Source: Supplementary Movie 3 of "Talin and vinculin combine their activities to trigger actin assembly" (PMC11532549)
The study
The authors use purified proteins and cells to ask how talin and vinculin, two actin-binding proteins of focal adhesions, act on actin. Both proteins normally hold themselves in an inactive form, so the authors made mutants that mimic the activated forms.

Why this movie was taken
It is a cell-free test, filmed by TIRF microscopy, which images only a thin layer next to the glass. Four panels, left to right: 1 µM actin alone; actin with 2.5 µM TΔ1ΔAIΔABD2; actin with 5 µM V1ab4; actin with both. TΔ1ΔAIΔABD2 is talin with one vinculin-binding site exposed, its autoinhibitory region deleted and its second actin-binding domain (ABD2) removed. V1ab4 is full-length vinculin with point mutations that release its head-tail contacts. Only actin is fluorescent (5% Alexa488-labelled, shown in grey); talin and vinculin are not seen. The buffer is low salt (25 mM KCl) with methylcellulose. The printed clock runs from 0 to 790 s over 80 frames, about 10 s apart. Scale bar 15 µm.

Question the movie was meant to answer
What do these talin and vinculin mutants, separately or together, do to the number and growth of actin filaments when talin lacks ABD2?

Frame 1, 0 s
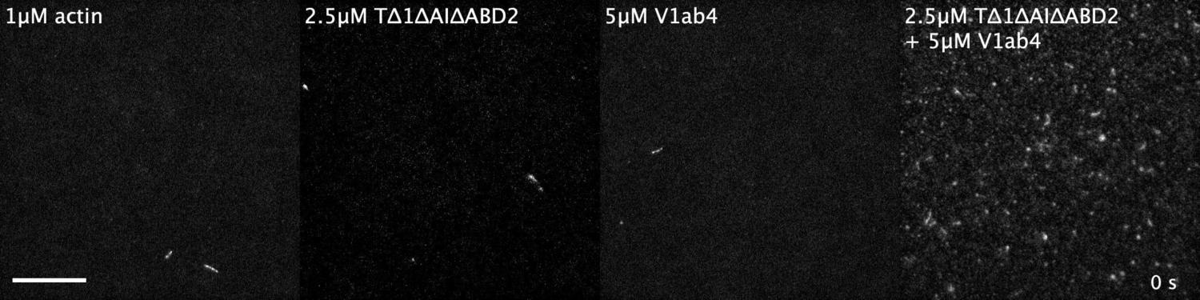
The system is purified actin polymerising next to glass. Monomers rarely form the small, unstable nuclei that start a filament; once a nucleus exists, it elongates, mainly at its barbed end. Methylcellulose holds filaments near the surface, where TIRF detects them. Activated talin and vinculin can bind each other through talin's exposed vinculin-binding site, and each can also bind actin: vinculin through its tail, and this talin through the domains left after ABD2 removal, ABD1 in the head and ABD3 at the rod's end. In other work, vinculin's tail has promoted nucleation in low salt and capped barbed ends, so filament number and growth rate must be read separately.

Nucleation is still sparse with actin alone and with either mutant alone, each showing only a few short filaments or specks. With both proteins, actin has already assembled into scores of puncta and short, sometimes curved filaments a few micrometres long at most. Time zero presumably follows mixing by some delay, so this assembly began before filming. The simplest guess is that the talin–vinculin complex nucleates actin, without needing ABD2. Clustering of actin, or better capture of filaments at the glass, could also contribute; whether the puncta elongate will help decide.

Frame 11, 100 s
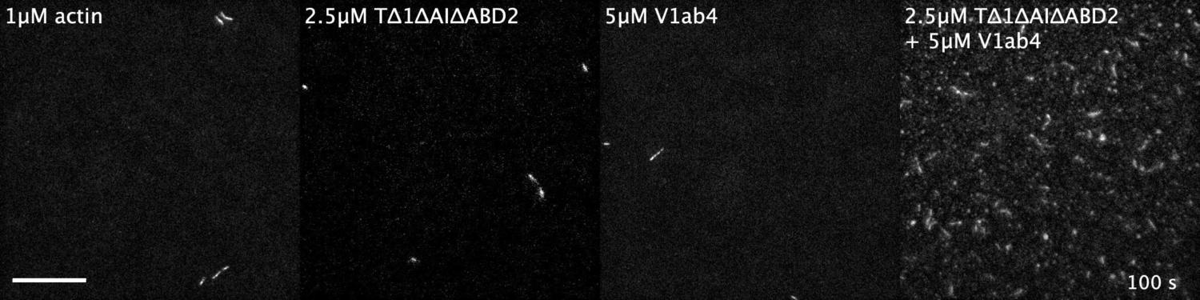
The actin assembled with both proteins is now elongating. Several puncta become short rods, and the curved filament near the middle of that field lengthens by about a micrometre, so at least some puncta were young filaments. This supports nucleation over mere clustering, although the brightest spot stays compact and may be a cluster. Many specks remain short, perhaps because so many ends share the monomer pool, or because vinculin tails slow the barbed ends; the frames cannot separate these.

Nucleation remains rare in the other three conditions. A filament pair enters or forms at the edge of the actin-alone field, and talin or vinculin alone gains only a few specks. Their existing filaments also lengthen slightly, so neither mutant fully blocks elongation at these doses. The clear difference is therefore still filament number.

Filaments of actin alone swing and drift, whereas those with both proteins largely hold position, so protein-mediated capture at the glass may also contribute to the high count.

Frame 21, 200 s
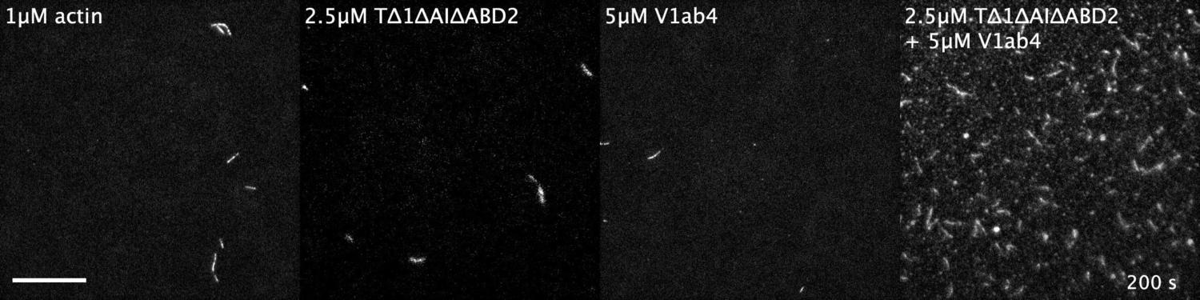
With both proteins, existing filaments keep elongating slowly: several near the middle of that field gain about a micrometre, roughly a few subunits per second at one end. Capture also adds filaments. At least two appear between 130 and 150 s already a few micrometres long, too fast for growth from new nuclei at 1 µM actin, so they probably formed in solution and landed. The count at the glass thus reflects nucleation plus capture. Bright compact spots persist and a few more appear without becoming rods, perhaps actin clusters.

Actin alone also gains mobile, ready-formed filaments, while talin-alone specks grow into short rods. Landing therefore does not require the mutants, but filaments remain far fewer without the pair.

The main vinculin-alone filament grows from one end only, and that end nearly pauses from about 100 to 200 s, advancing less than half a micrometre. Reversible barbed-end capping by the vinculin tail would look like this, but one filament cannot establish it.

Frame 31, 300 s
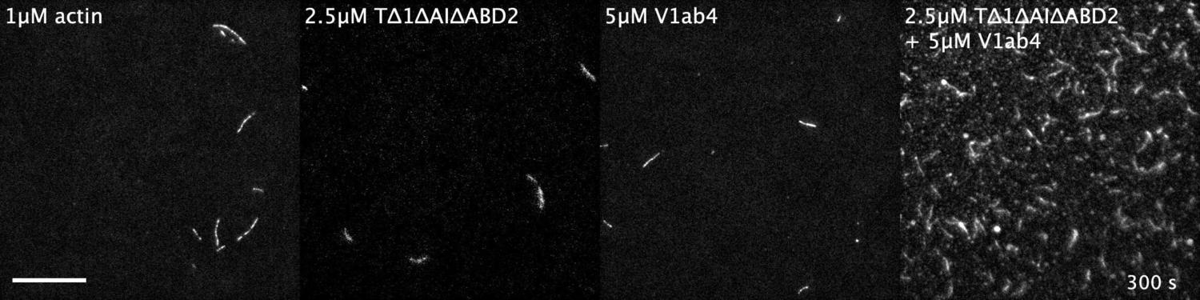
Capture and contact between filaments now add to the assembly with both proteins. Between 220 and 230 s, two short filaments become linked into one bent, persistent structure and a thick, bright filament nearly 5 µm long abruptly appears below. By 250 s, a bright compact spot sits at the end of an existing filament and stays there. These steps are too sudden for barbed-end growth, so actin formed elsewhere probably lands and attaches. Talin–vinculin complexes carrying several actin-binding sites could cross-link it without ABD2, although methylcellulose also favours bundling. Most of the gain is still gradual and spread over the field: traceable actin rises from about 220 to 310 µm, less than a micrometre per object on average.

Actin alone elongates visibly faster: two mobile filaments gain roughly 2–4 µm, near the expected barbed-end rate at 1 µM, although bending into the TIRF layer may exaggerate this. With talin or vinculin alone, the main filaments gain only about a micrometre, suggesting slowed elongation. The main talin-alone filament grows steadily at one end and then stops abruptly at about 280 s, as capping or an obstructed end would cause. The original vinculin-alone filament resumes lengthening, weakening the complete-capping idea; a second, which landed by 220 s, gains well under a micrometre. Filament numbers there remain low.

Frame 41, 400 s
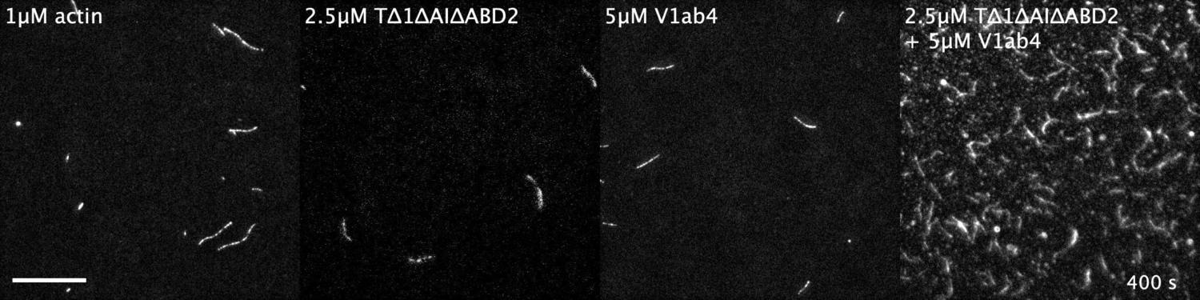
Slow elongation now dominates with both proteins. Most of the filaments seen at 300 s are still in place, and several extend by about a micrometre. On the right of the field, a curved filament gradually comes to meet the segment beside it. That gap closes over tens of seconds, as growth would do, although small movements into the TIRF layer could contribute. A new compact actin spot arrives abruptly by 320 s and stays put without forming a rod, as a captured cluster would.

Actin alone offers a useful contrast. Two filaments meet at one end by about 330 s, then separate by 380 s, so contact in methylcellulose need not make a lasting link. This modestly favours protein-mediated attachment in the combined condition. Bright compact spots also arrive here by 400 s, so such spots do not require the mutants. These free filaments gain roughly 2–4 µm, while most with talin or vinculin alone gain 1–2 µm, consistent with slowed barbed ends. Growth is nevertheless uneven: the main talin-alone filament stays arrested, and one short actin-alone filament pivots about a fixed point without lengthening. The second vinculin-alone filament now lengthens steadily at one end, so it was not permanently capped. Another lands by 320 s, but numbers remain low.

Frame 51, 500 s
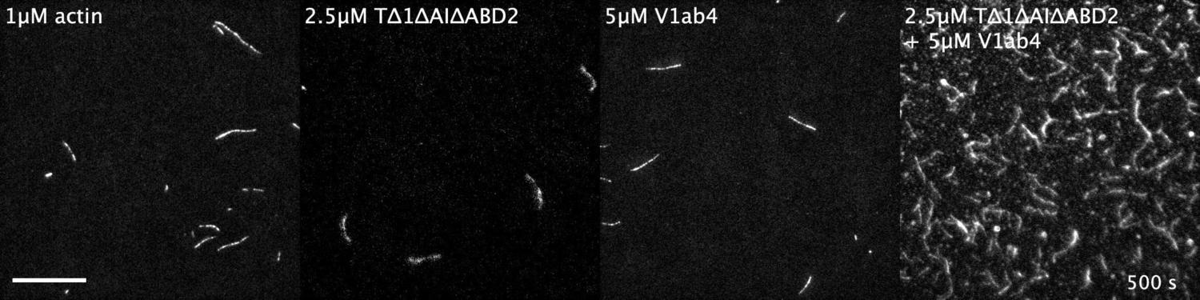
With both proteins, attachment of ready-formed actin now reshapes the array alongside slow elongation. On the right of that field, a piece about 3 µm long appears at the head of the curved filament by 410 s, and a second, nearly 5 µm long and bright, bridges from it to a short filament above by 420 s. The result is one long, winding line that then stays in place. Ten seconds is far too short for barbed-end growth over these distances at 1 µM actin, so preformed filaments or a bundle probably landed and were held there. Elsewhere, many anchored filaments extend gradually. Bright compact spots still do not become rods, supporting the view that they are clusters.

The other conditions gain few filaments, so sustained elongation does not substitute for nucleation. The main talin-alone filament keeps its curve and stays arrested, while two others each grow by a little over 1 µm, and free actin swings and bends. Talin's remaining actin-binding domains may therefore hold filaments at the glass and slow or block some ends. One vinculin-alone filament gains 1–2 µm, against roughly 2.5 µm for an actin-alone filament.

A long actin-alone filament kinks and then separates at about 490 s into two pieces of 4–5 µm that together match its former length. It therefore probably broke, or came apart at an earlier end-to-end join.

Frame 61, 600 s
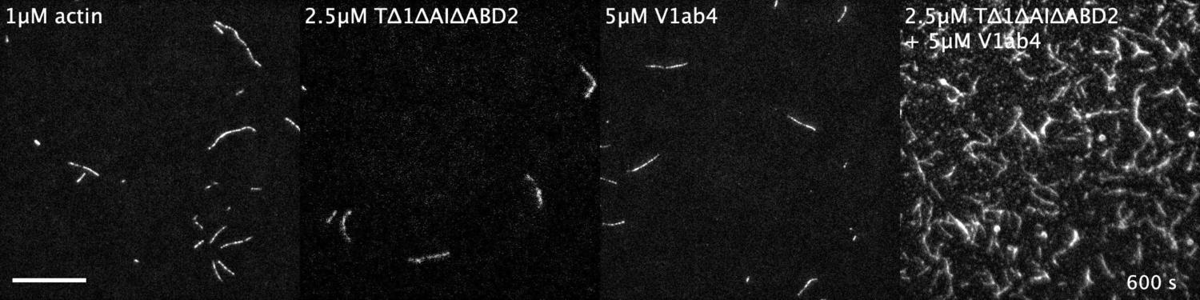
With both proteins, slow elongation and attachment keep joining the anchored actin into a network. A thin, faint filament extends over tens of seconds from the thick, curved structure near the centre toward its right-hand neighbour. That thick structure is probably a bundle, and its thin extension suggests that at least one end inside it remains free to grow. To its left, a gap between two filaments closes by 550 s and stays closed. A filament nearly 3 µm long appears abruptly at 510 s and a crossed structure just below the label brightens by 570 s, so landing probably continues. The compact spots still do not become rods.

Actin alone gains several mobile filaments, and two meet at an angle on the left. The two pieces of the broken filament now swing independently, which rules out a mere bend out of the TIRF layer. One long filament keeps a forked end, probably two filaments lying together, so side-by-side contact does not require the mutants.

With talin alone, a short filament lands beside a curved one by 570 s and stays. The lowest filament gains nearly 2 µm, so talin does not hold every end at a slow rate. The second vinculin-alone filament stops growing at about 520 s while others gain about 1 µm, so ends within one field behave differently. Neither mutant alone approaches the pair's filament number.

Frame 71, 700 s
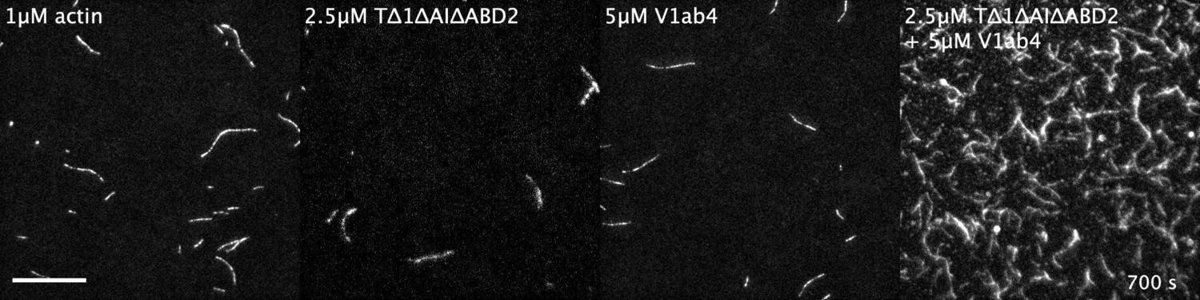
With both proteins, the actin network keeps its arrangement but is still filling in. Filaments and junctions persist with almost no loss, while new actin appears at about forty sites. Traceable length rises by roughly 50 µm, much as in the previous 100 s, so neither monomer depletion nor a general block of barbed ends is evident. Crowding hides some ends, so this is a minimum.

Actin alone still elongates clearly: the curved filament at right-centre gains a little over 2 µm, and the short tethered filament remains about 2 µm long. A filament several micrometres long appears near the top between 680 and 700 s, probably by landing. The angled pair on the left parts by 620 s, comes close again and then drifts apart by 660 s, so that contact was not a stable link.

Talin alone shows a more lasting association. At the edge of its field, a bright segment abruptly joins the bend of an existing structure by 650 s and stays, while the lower arm keeps lengthening slowly. Another filament probably landed there, suggesting that this talin can hold filaments together without vinculin or ABD2, although methylcellulose could help. Vinculin alone gains a few short filaments and otherwise grows slowly. Neither mutant alone approaches the pair's filament number.

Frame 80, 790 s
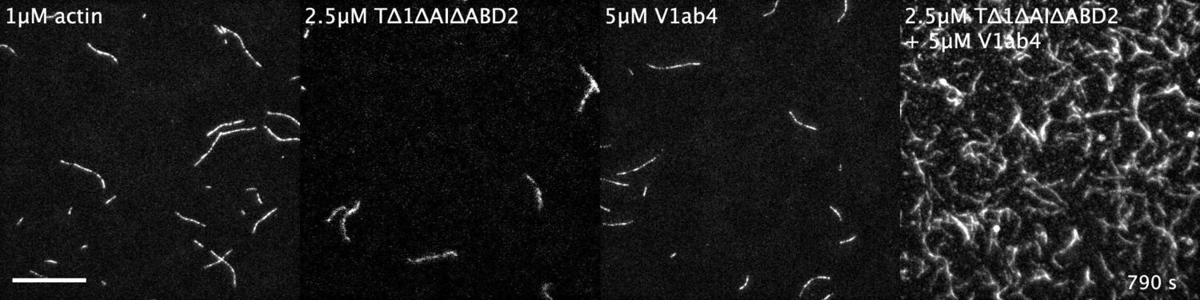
With both proteins, assembly continues to the end inside an otherwise stable network. Most filaments, junctions and compact spots persist, while traceable actin rises by a further 50–70 µm, no more slowly than in the previous 100 s. Part of this is gradual extension, and part is landing: filaments nearly 5 µm long appear abruptly by 710 s in the lower right of the field and by 770 s in the lower left, and both remain. The supply of actin is therefore not exhausted, although free monomer itself is not measured.

Actin alone keeps growing, its large curved filament gaining roughly 2 µm. A filament several micrometres long appears beside it by 770 s, too suddenly for growth, so it probably landed. Its contacts stay fluid: two lower filaments merge by 740 s and separate by 760 s, when one of them crosses another filament.

With talin alone, the short filament that landed earlier extends by about 1–2 µm and meets its curved neighbour by 780 s. Both hold position, supporting anchoring that still permits elongation; overlap could mimic the join. Vinculin alone gains only a few short filaments.

Overall, the pair's clearest effect is filament number, without talin's ABD2. Cooperative nucleation is the likeliest explanation, though capture at the glass also contributes.

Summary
Actin assembly has a slow step, nucleation, and a faster one, barbed-end elongation. Actin alone showed two short filaments at 0 s. Filaments then accumulated gradually, some landing ready-formed, and kept growing; several exceeded 10 µm by 790 s. Talin or vinculin mutant alone also left filaments sparse, though some grew to about 10 µm.

With both mutants, scores of puncta and short filaments were already present at 0 s. Many became rods by 200 s. Elongation, landing and contact then joined them into a connected array by 400–600 s. The array kept its arrangement but never reached a steady state: traceable actin rose roughly eightfold from 0 to 790 s and still climbed by 50–70 µm in each of the last intervals, with almost no loss. Actin supply was therefore not exhausted.

Talin and vinculin activated together probably form a complex that brings several actin-binding sites together and stabilises nuclei. Capture at the glass adds to the count, sometimes in single steps of 3–5 µm, and probable cross-linking holds the array together.

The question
Together, the mutants greatly increase filament number without talin's ABD2, so ABD2 is dispensable for this joint effect at low salt. Neither alone does so: a few filaments or specks per field at 0 s, and roughly nine with talin and eighteen with vinculin at 790 s, against about twenty-four with actin alone.

Growth is answered only partly. Filaments elongate in every condition, so neither mutant fully blocks it. Where growth could be followed with either mutant alone, steadily growing filaments gained about 1–1.4 µm per 100 s, against 2–2.5 µm for long actin-alone filaments, but few can be measured. With the pair, total length divided by object number rises by only 0.5–0.8 µm per 100 s, suggesting slow growth per filament, although specks and crowding bias this figure.

The 0 and 200 s frames show the number effect best; 410–420 s show capture, and 400–790 s show growth. Nucleation and capture remain unseparated, with one field per condition.

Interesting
First, compact spots in the combined condition stay put from 200 to 790 s without becoming rods. They could be actin held in talin–vinculin clusters, or aggregates; actin alone also gains bright compact spots, though mobile ones, which keeps aggregates plausible. I am confident they persist but unsure what they are. Labelling both mutants and testing a binding-deficient pair would help.

Second, several single-mutant filaments grow from one end while the other stays fixed, and growth can stop. The main talin-alone filament arrests at about 280 s and does not restart. One vinculin-alone filament arrests from about 520 to 720 s, and another nearly pauses from 100 to 200 s and then resumes. This could mean intermittent capping, or ends trapped at the glass; the study's companion movies are described as showing talin–vinculin complexes capping ends, sometimes transiently. However, one tethered actin-alone filament also stays near 2 µm from 200 to 790 s. In another assay, talin-peptide-activated vinculin bundled filaments without affecting their dynamics (PMC7682986). Confidence is moderate to low because few filaments are visible. Tracking many seeded filaments with marked ends, across mutant doses, would test it.

Third, talin-alone filaments hold curved shapes and join lasting contacts, while most actin-alone filaments swing and separate. Talin's remaining ABD1 and ABD3 may anchor and cross-link actin, perhaps through the dimers formed at the rod's end (PMC4686655). Confidence is moderate, since methylcellulose favours bundling. Repeating without methylcellulose, on differently passivated glass and with ABD1 or ABD3 mutants, plus low-speed bundling sedimentation, would test this.

